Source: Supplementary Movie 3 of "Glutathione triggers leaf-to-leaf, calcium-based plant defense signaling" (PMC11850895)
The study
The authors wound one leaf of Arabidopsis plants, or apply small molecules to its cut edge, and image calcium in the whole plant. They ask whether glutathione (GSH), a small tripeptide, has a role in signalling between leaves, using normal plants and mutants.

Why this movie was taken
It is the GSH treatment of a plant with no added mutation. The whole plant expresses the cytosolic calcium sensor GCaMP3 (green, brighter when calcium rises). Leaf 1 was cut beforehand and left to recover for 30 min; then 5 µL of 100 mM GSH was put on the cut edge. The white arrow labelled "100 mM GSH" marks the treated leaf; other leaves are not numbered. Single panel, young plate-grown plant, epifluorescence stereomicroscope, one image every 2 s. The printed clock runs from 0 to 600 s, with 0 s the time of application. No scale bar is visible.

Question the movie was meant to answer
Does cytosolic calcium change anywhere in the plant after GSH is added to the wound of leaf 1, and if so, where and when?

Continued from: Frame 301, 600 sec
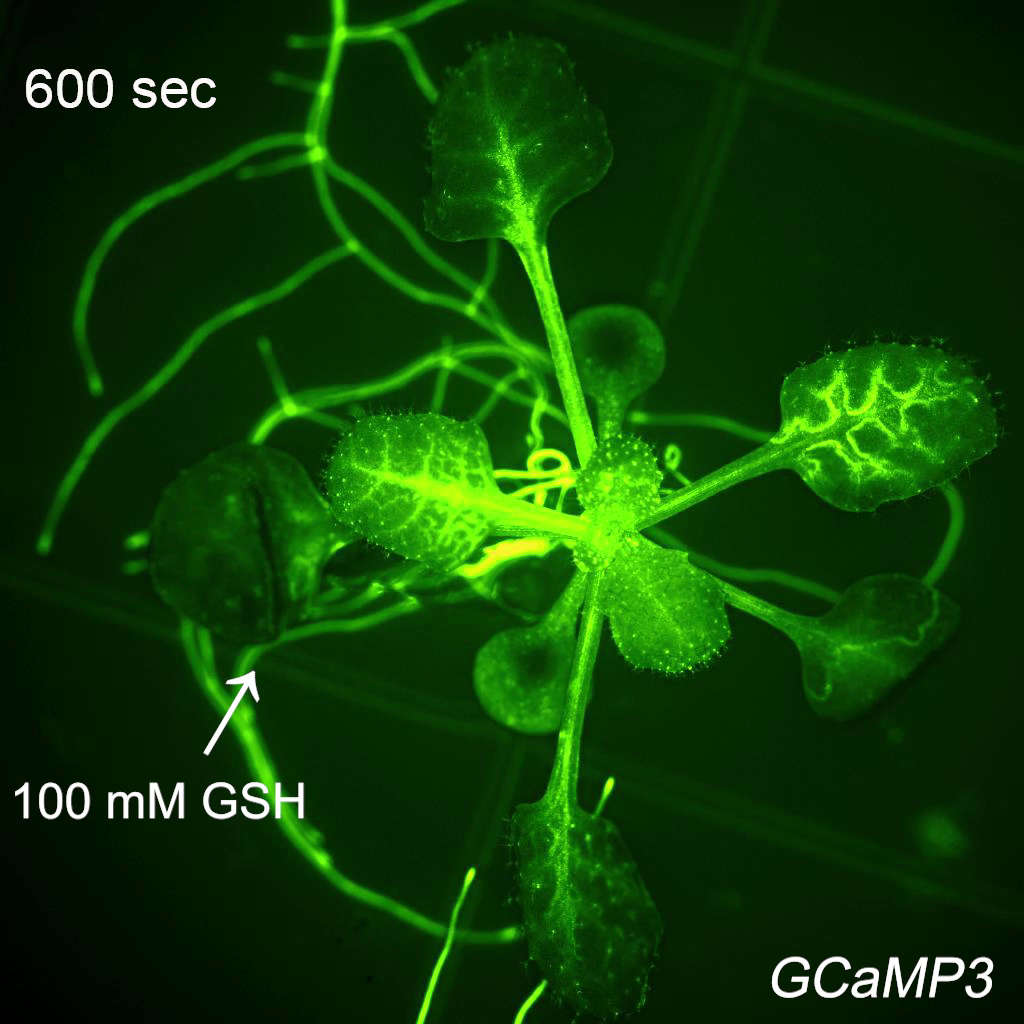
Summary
The rosette behaves as leaves linked by veins, in which a stimulus at one old wound raises cytosolic calcium in distant blades. Leaf 1 stayed at rest until the drop touched its cut at about 50-52 s. GCaMP3 then brightened near the cut, through the tip-side veins from 90 s and the petiole side after 106 s. Calcium next rose in the overlapping blade (158 s), second leaf (168 s), a tiny apical leaf (164-172 s), third leaf (190-200 s), fourth leaf (first patches 200-212 s), a half-grown young leaf (222-232 s) and rounded leaf (petiole by 232-242 s, blade 262-278 s). Most blades lit first at margins and minor veins, then in mesophyll, and in some leaves later around midribs; the rounded leaf lit along its petiole first. This probably reflects a trigger delivered through xylem and unloaded at vein endings, with short-range spread, as proposed for wound signals (PMC9586480). Patches hollowed into outlines as cells presumably pumped calcium out and channels desensitized. By 600 s most blades were recovering, but calcium was rising again beside the third leaf's main veins.

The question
The movie clearly answers where and when. Leaf 1 responds within seconds to tens of seconds of contact. At 180 s the overlapping blade, second leaf and tiny apical leaf have joined, about 105-120 s after contact; by 266 s the third, fourth and half-grown leaves are active, and by 300 s the rounded leaf is too. Intact expanded blades roughly double to triple their mean brightness. The cotyledons show only a slow, patternless drift of under 20%, and the roots show no front, only a slow rise that began before contact and later dimming. The baseline at 0 s, which lasts until contact, links the response to the drop. Whether GSH specifically causes it is only partly answered: this panel has no control drop or GSH tracer. In the companion movies the same treatment raises mean brightness of intact leaves by at most about 20% in one glr3.3 plant but roughly doubles it in several leaves of one glr3.6 plant, which points to GLR3.3 and argues that touch and liquid alone are not enough. In other work, GSH fed into the xylem depolarised a distant leaf (PMC10828190).

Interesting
1. The third leaf rises twice: its islands are active by 266 s, and the inner edges of those patches, beside the main veins, dim to a low near 460 s and then brighten past their first peak by 600 s, after leaf 1 recovered and after the drop collapsed at 262 s. Leftover trigger may slowly escape from large veins. I am sure of the pattern, unsure of the cause. Removing leaf 1 at about 300 s would test whether continued supply is needed.

2. The rounded leaf responds mainly in one half, after its petiole strand lights on the stem side, and the cotyledons never do. Vascular supply or channel sensitivity may differ. I am confident of the asymmetry and moderately favour supply. Xylem dye applied to leaf 1 would map supply; applying GSH directly to the silent tissue would test sensitivity.

3. The second leaf's blade narrows in projection, by roughly 15% across its middle, mostly between about 330 and 480 s, after its calcium peak. It may be rising or curling through a turgor change, perhaps from water drawn out or from calcium-linked ion loss. I am fairly sure the shape changes, but not that calcium causes it. Side-view imaging with an osmotically matched, pH-matched control drop would test this.

